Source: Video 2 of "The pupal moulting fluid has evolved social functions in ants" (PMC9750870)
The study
The authors keep pupae of the clonal raider ant Ooceraea biroi apart from their colony, look for what changes, and then test how pupae, adults and larvae interact.

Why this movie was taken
To watch unmanipulated adults meet pupae that had been kept alone. Pupae were isolated for 1 day so that fluid could accumulate, then adults were added. Fluid that accumulates in isolation forms a clear droplet at the abdominal (gaster) tip. The first frame shows eight pupae in two rows, heads towards the middle and gaster tips outwards; the last is a closer view of a dark adult and a pupa, so the file has more than one view. It appears to be ordinary colour video in reflected light, with no dye or fluorescent marker mentioned. Ants are females; no genetic manipulation is described. No clock or scale bar is visible in these two frames; frame interval, playback speed and scale are not given for this movie, and many frames are repeats.

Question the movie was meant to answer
How do adults behave towards pupae carrying accumulated fluid, which part of the pupa do they contact, and does the fluid change?

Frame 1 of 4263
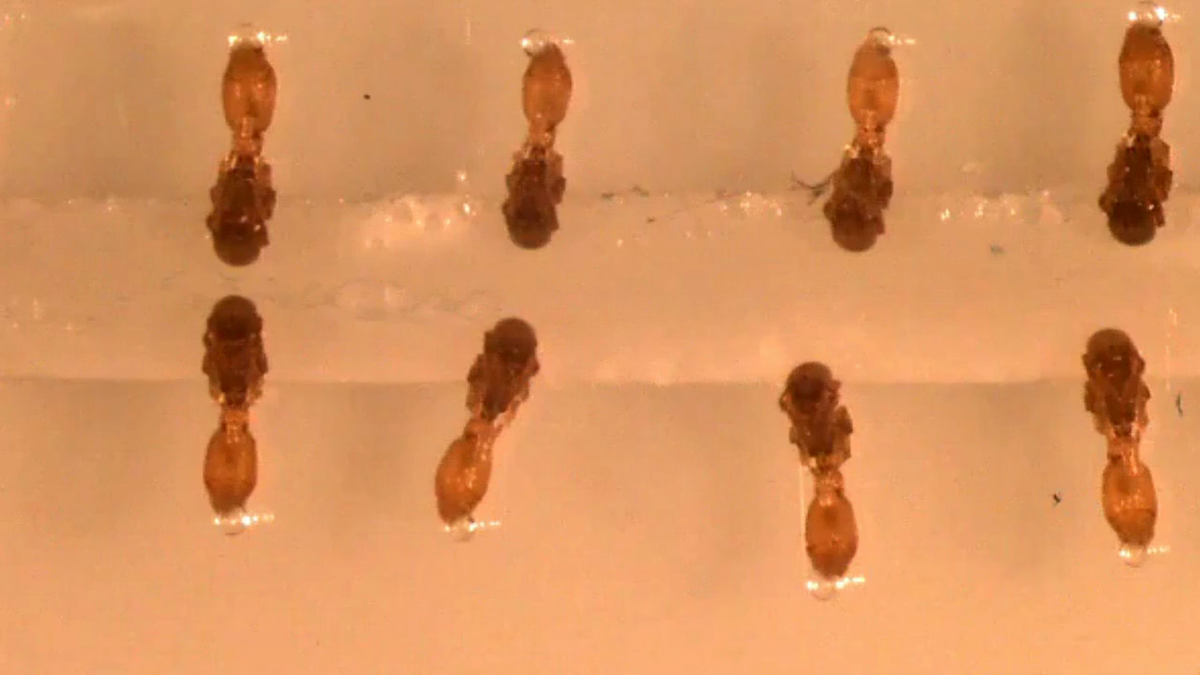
These eight late-stage pupae of the clonal raider ant are alone, and each appears to hold a clear droplet at its gaster tip. The system has two partners: an immobile pupa, which neither feeds nor grooms itself, and adult females that normally tend the brood. Inside the pupa, the adult body is being completed beneath the pupal cuticle. The dark heads and thoraces against amber gasters fit advanced tanning of the new adult cuticle, which places these animals late in development.

In insects generally, epidermal cells secrete moulting fluid, rich in enzymes that digest the old cuticle, into the gap between old and new cuticle, and much of it is usually resorbed before eclosion. The droplets are probably this fluid leaving at the posterior end, although hindgut waste or a glandular secretion could look the same here. Their restriction to the gaster tip argues for release at one site rather than general leakage or condensation.

After a day without nestmates, the retained droplets suggest that the pupae do not clear this fluid themselves. No adult is present yet, so this is the baseline. Adding adults will test whether they seek out the gaster tip, and whether the droplets then shrink through drinking, wiping or spreading.

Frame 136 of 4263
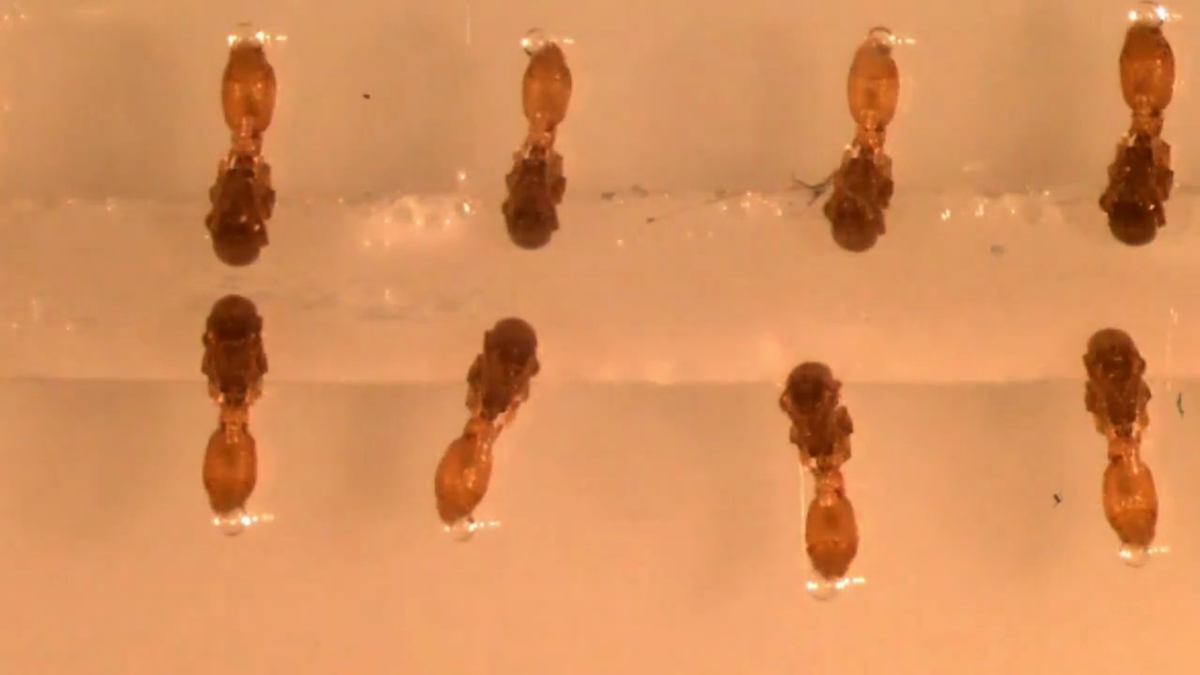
The eight pupae and their fluid did not visibly change: each still carries its droplet at the gaster tip, none moves, and no adult has arrived. Immobility is expected of a pupa still enclosed in its cuticle. The unchanged droplets show neither fresh release nor loss by resorption or evaporation, but this is weak evidence of stability. The opening may be a held or repeated image, and accumulation over a day would probably be too slow to see in a short stretch anyway. The baseline therefore stands, with all eight pupae still carrying fluid before contact with adults.

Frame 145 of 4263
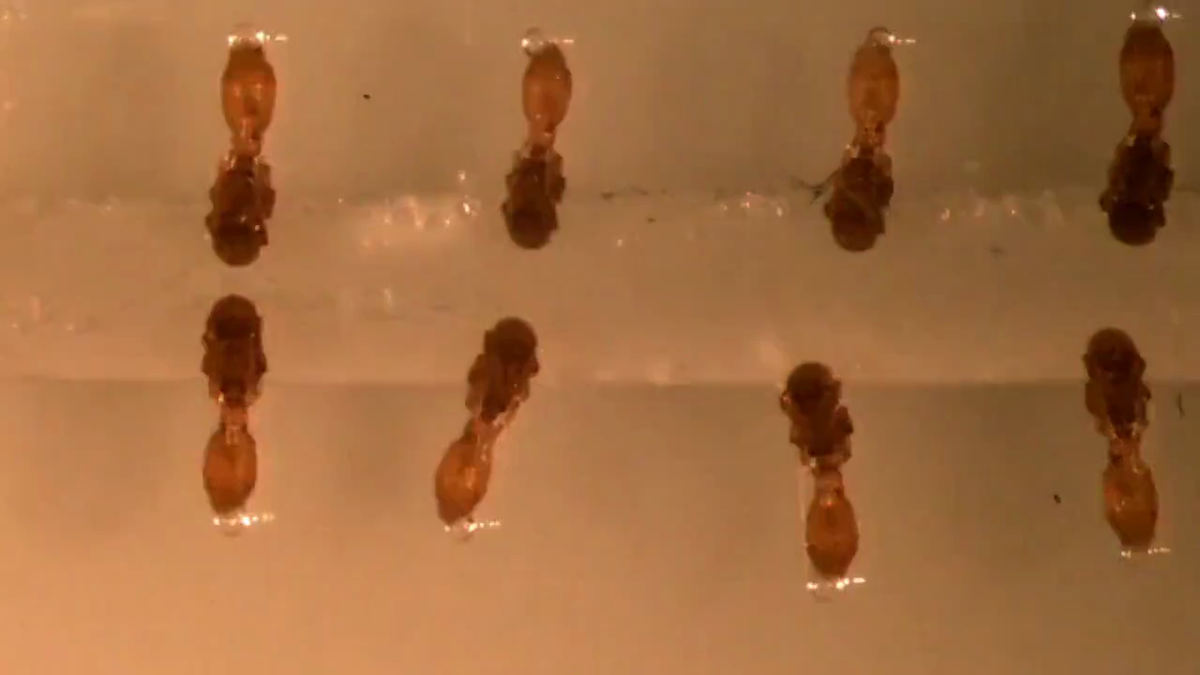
The pupae and their fluid show no convincing biological change: all eight remain immobile in the same postures, and no adult has reached them. A shadow grades across the scene, cutting the light to about half at one end of the rows but by only about a tenth at the other, so the deeper brown of the bodies reflects lighting rather than further tanning of the cuticle, which takes hours or longer. Someone working over the dish could cast such a shadow, but nothing here shows what did.

The same shading makes the clear droplets harder to see, most obviously on the pupa at the shaded end of the lower row, where the rounded outline of the fluid has nearly vanished. Glints persist at the gaster tips, but they alone cannot show how much fluid remains. With no nestmate present to remove it, and the loss of outline following the shadow, lost contrast explains this better than drinking, sudden resorption or evaporation. Fluid loss can be judged only once adults arrive, by comparing droplets under the same lighting.

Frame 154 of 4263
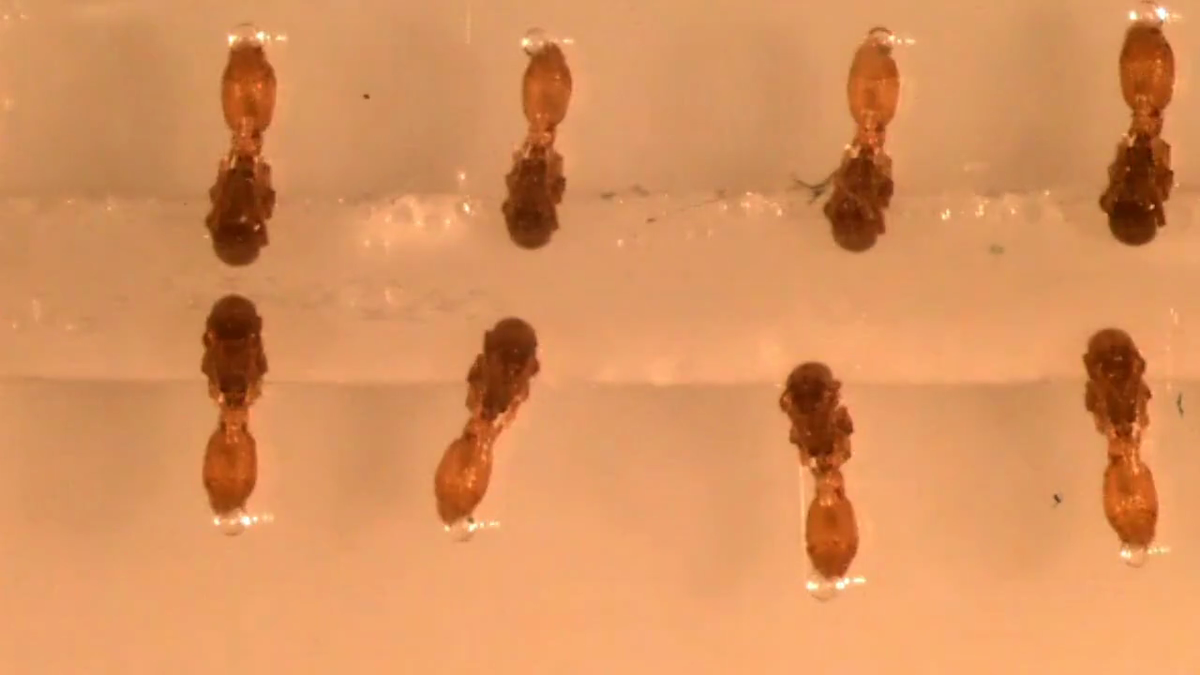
The pupae are still holding their fluid, and nothing in the system visibly changed. With the brightness restored, a rounded droplet is again clear at the gaster tip of the end pupa in the lower row, where it had seemed to vanish. A pupa is very unlikely to resorb and re-release a whole droplet in so few frames, so this supports the earlier reading that only contrast was lost. The bodies also look paler again, confirming that the cuticle had not tanned further.

All eight pupae keep the same postures, and no adult is present to drink or wipe the fluid. Each droplet stays as a compact bead rather than spreading along the gaster, probably because surface tension holds it on a poorly wettable pupal cuticle. That would leave the fluid exposed at one spot where a nestmate could reach it, but whether adults go there is still untested.

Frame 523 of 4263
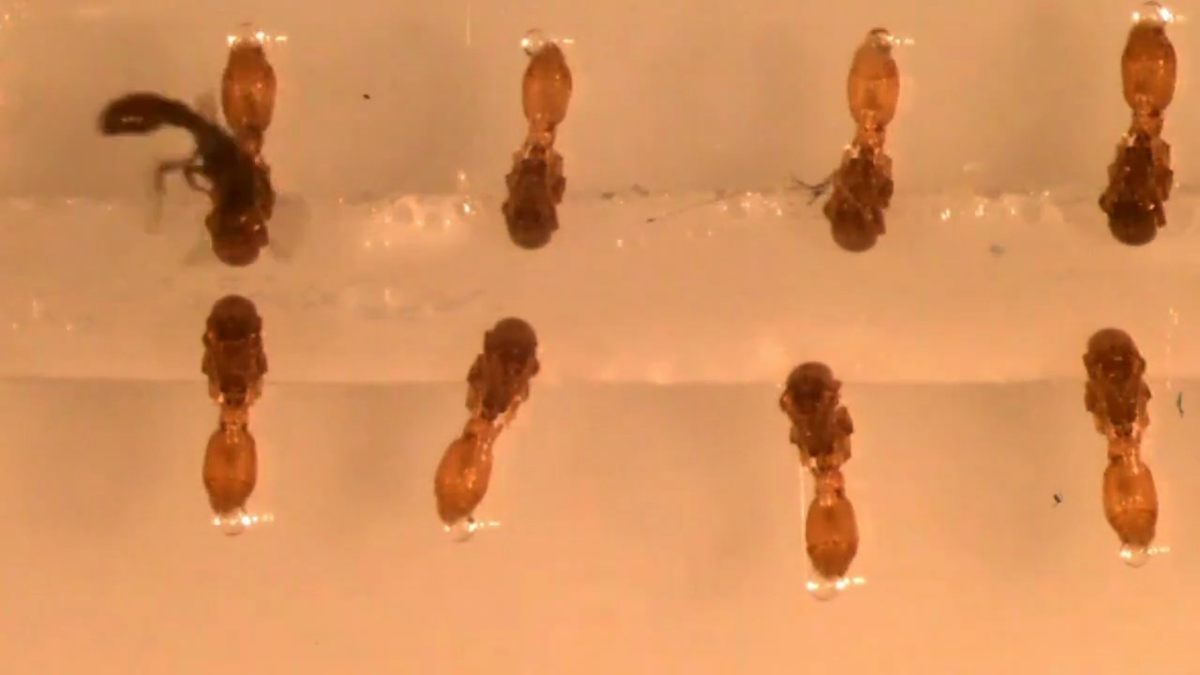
An adult has now reached the pupae, and her first visible contact is with a pupa's body rather than its fluid. After an adult appeared at the edge and lingered there, she walked to the nearest upper-row pupa and met it at the gaster, one antenna blurring close beside the droplet. She then slid her head down to the waist and crossed it, came back over the gaster, and turned so that her head now lies over the thorax and head, well away from the tip.

Most clonal raider ant workers lack eyes entirely (PMC10050096), and ants rely heavily on smell and touch. Her blurred antennae and forebody fit rapid antennal probing, probably reading cuticular hydrocarbons that mark the pupa as brood. She may also simply be climbing over an obstacle while exploring, and her mouthparts cannot be resolved.

The contacted pupa stays immobile and keeps its droplet, as do the other seven, so there is no sign of drinking yet. She passed within a fraction of a gaster length of the fluid and did not stop, so nearness alone does not trigger feeding; she may need to touch or taste it.

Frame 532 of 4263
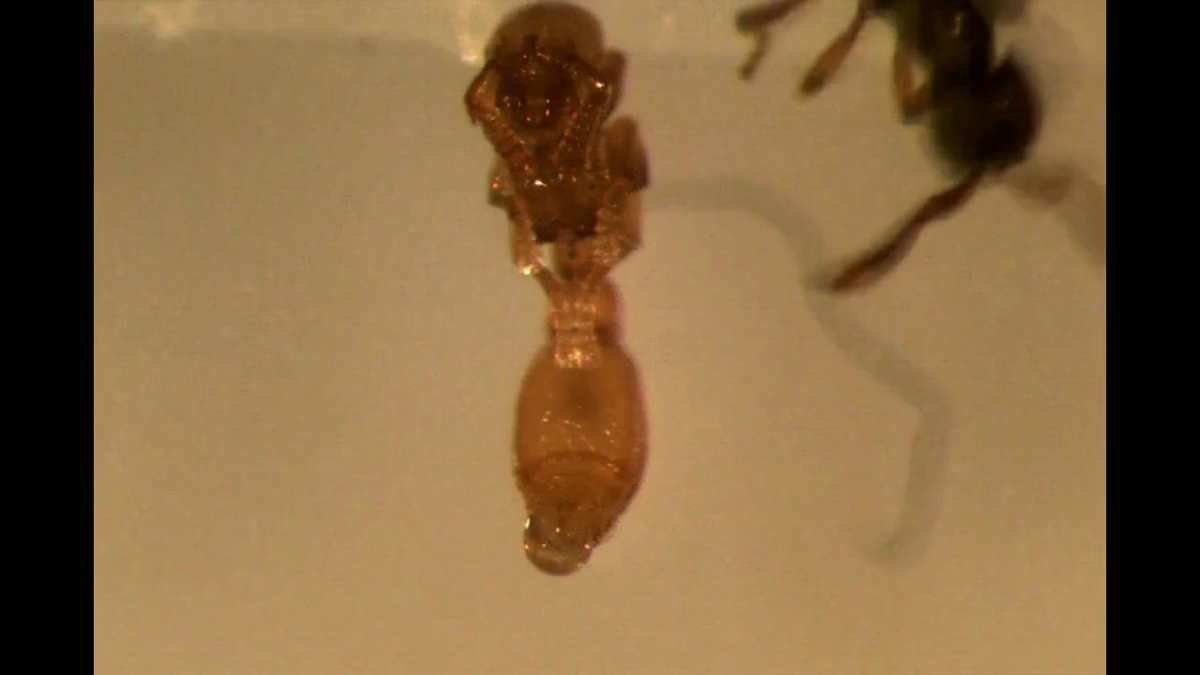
The view has cut to a closer shot, so this is a new encounter rather than the next step of the last one: a pupa still holds its fluid while an adult approaches but has not touched it. The adult's dark head is beside the pupa, and one thick-tipped antenna reaches down towards the pupa's side while the other is blurred by motion. In ants, antennae carry dense smell and touch receptors, so she is probably sampling odour before contact, though ordinary exploration would look the same.

The pupa lies belly up, its legs and antennae folded along the body with no cocoon around it, so nestmates can reach its surface directly. The clear fluid caps the gaster tip, more to one side, and seems to cling to the last segments, which suggests more wetting than the compact beads I described earlier. The limb splayed out on one side and the pale glint at its waist match the third pupa of the lower row, so this is probably one of the eight. Its fluid stands out less beyond the tip than it did there, but light and focus differ, so a loss before this shot is only possible.

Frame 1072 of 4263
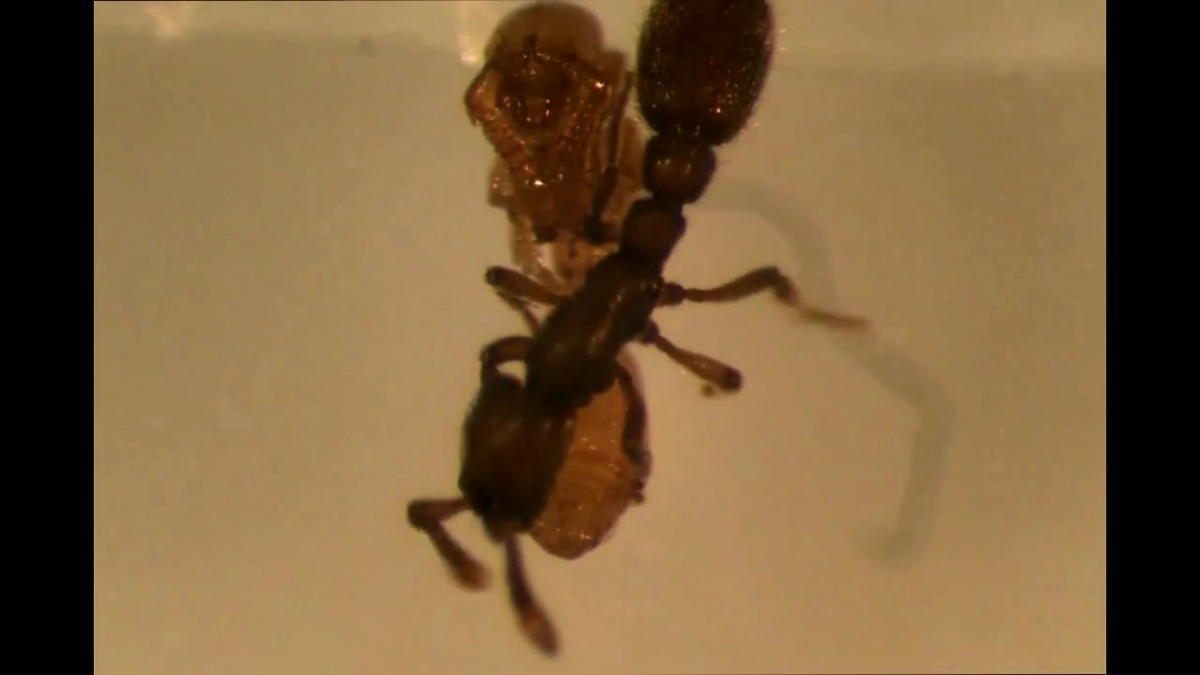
The pupa is losing its fluid under the adult's mouth: within a hold that has barely shifted, the clear bulge at the gaster tip has disappeared. She reached the pupa beside its thorax and waist, moved her head onto the gaster while one antenna extended to the tip, then settled with her head along the side where the droplet hung. This supports the idea that she samples the body before locating the fluid, probably by smell and touch.

Soon after she settled, the bulge beside her mouth end shrank and was gone within a few tens of frames, leaving a thin clear cap that later narrowed to a small point. The segments at the tip kept their place while the bulge went, so tilting of the gaster by her grip does not explain the loss.

Her forelegs brace around the gaster while her antennae move freely beyond it, a posture that fits feeding better than crossing an obstacle. She is probably drinking, with the glossa lapping and a muscular pharynx drawing liquid in, but wiping or grooming the tip would look similar and her mouthparts are hidden.

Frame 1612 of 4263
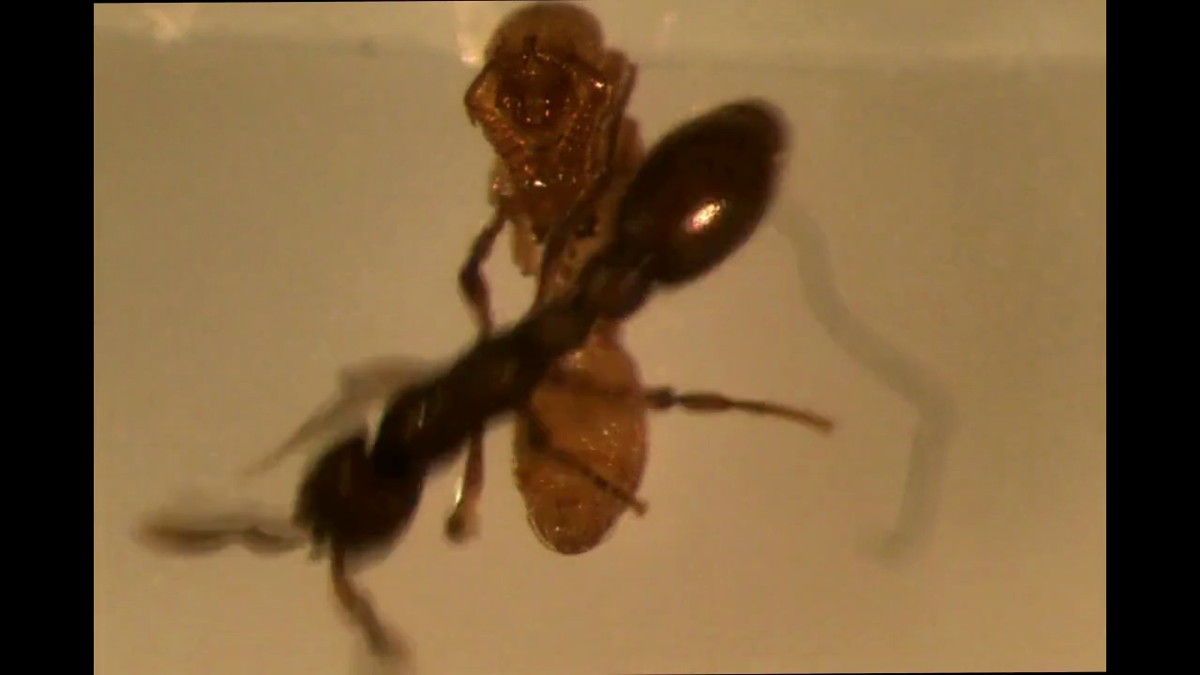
The adult has stayed on the pupa long after its visible fluid went and has only now let go, leaving a drained tip. She kept her head against the side of the gaster tip and her forelegs around it for most of this interval, moving mainly her antennae, while no bulge stood there. She may have been licking a last film or fluid still seeping out, or grooming. The visible droplet alone therefore does not set how long she holds on.

She then swept her head across the tip and back, probably checking it, before turning away along the gaster and walking off to the side with her antennae sweeping.

With her head gone, the gaster tip is exposed and the bulging clear cap is missing; at most a thin clear rim remains, either leftover film or transparent pupal cuticle. No wet patch shows beside the pupa, which argues against simple spillage, so drinking is the best explanation, though wiping onto her mouthparts remains possible.

The pupal gaster keeps its full shape, consistent with her taking external fluid rather than wounding it. Swallowed liquid would normally enter her crop, but that cannot be seen here.

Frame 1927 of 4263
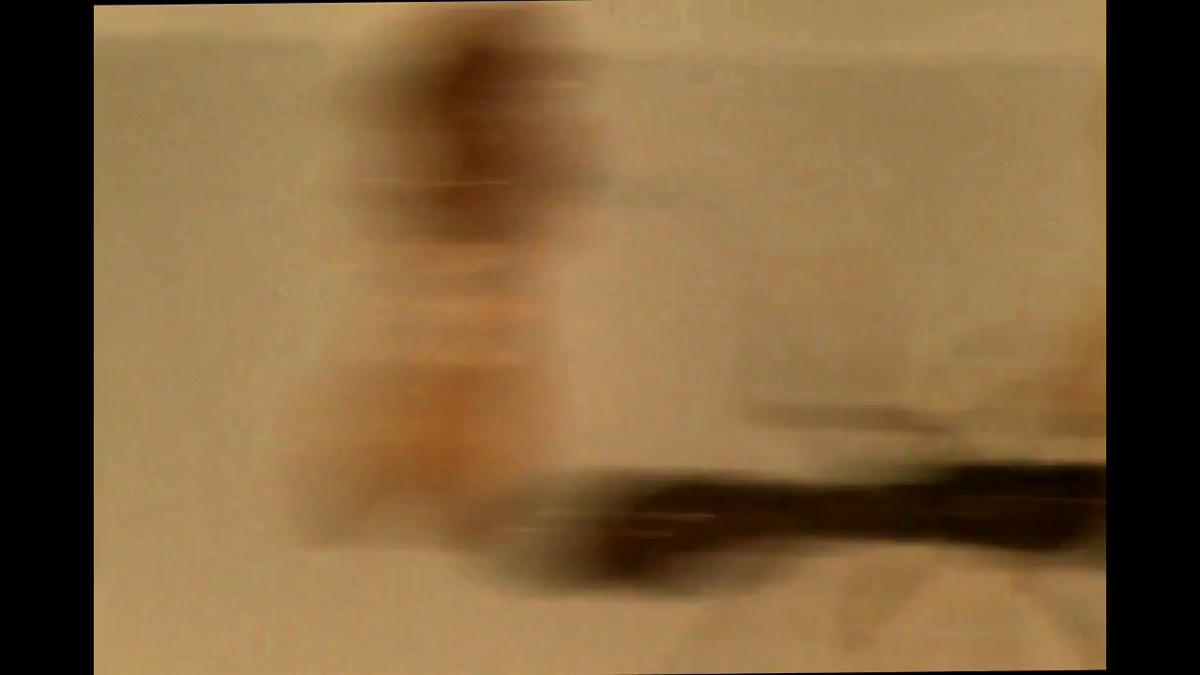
The pupa has been left drained, and its droplet does not visibly re-form, so any further release must be slow compared with the adult's removal of the fluid. Once she walked clear, the whole gaster tip lay exposed, with distinct segments, no bulging cap and only a thin transparent rim. That rim stayed the same throughout, which favours loose pupal cuticle over a film of liquid, though a little moisture could remain.

The adult circled closely past the emptied tip and her legs touched it, but her head pointed away and she did not resume mouth contact. Whatever had kept her at the tip after its bulge went, perhaps a last film or its taste, no longer does; satiation would look similar. She then stood nearly still, her gaster toward the pupa and her head out of view. Amber material beside her forebody may be another pupa, so she could be feeding again, but this is unconfirmed.

The final blur affects both animals and reflects a moved view, not a reaction by the immobile pupa.

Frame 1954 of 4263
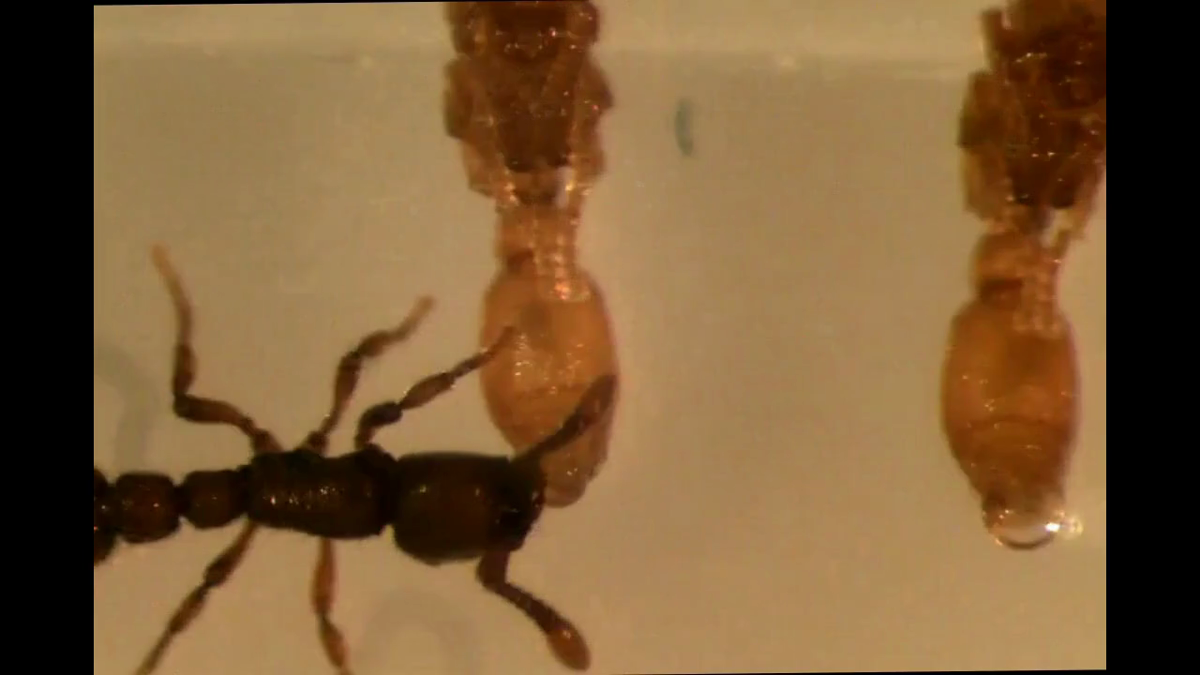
The adult has gone from the drained pupa to its neighbour and now holds her mouth end against that gaster tip, so the amber material I noted earlier was indeed a second pupa. One foreleg and one antenna rest on its gaster while she stays almost still, the same posture as in the first bout, so she is probably drinking again. This makes satiation a less likely reason for leaving the first pupa and favours depletion of its fluid.

The spacing of the row and a dark flake beside the second pupa's thorax identify these two as the third and end pupae of the lower row in the opening view. Both carried a bead there. The exposed part of the second tip now shows no bulging droplet, so some of its fluid has probably gone already, although her head hides the rest.

The next pupa along, with no adult on it, still carries a large clear bead, whereas the visited one was left dry. It lies beyond the opening view, so the row holds more than the original eight. Because they share the same surroundings, evaporation or general resorption explains the first loss poorly; removal by the adult fits better.

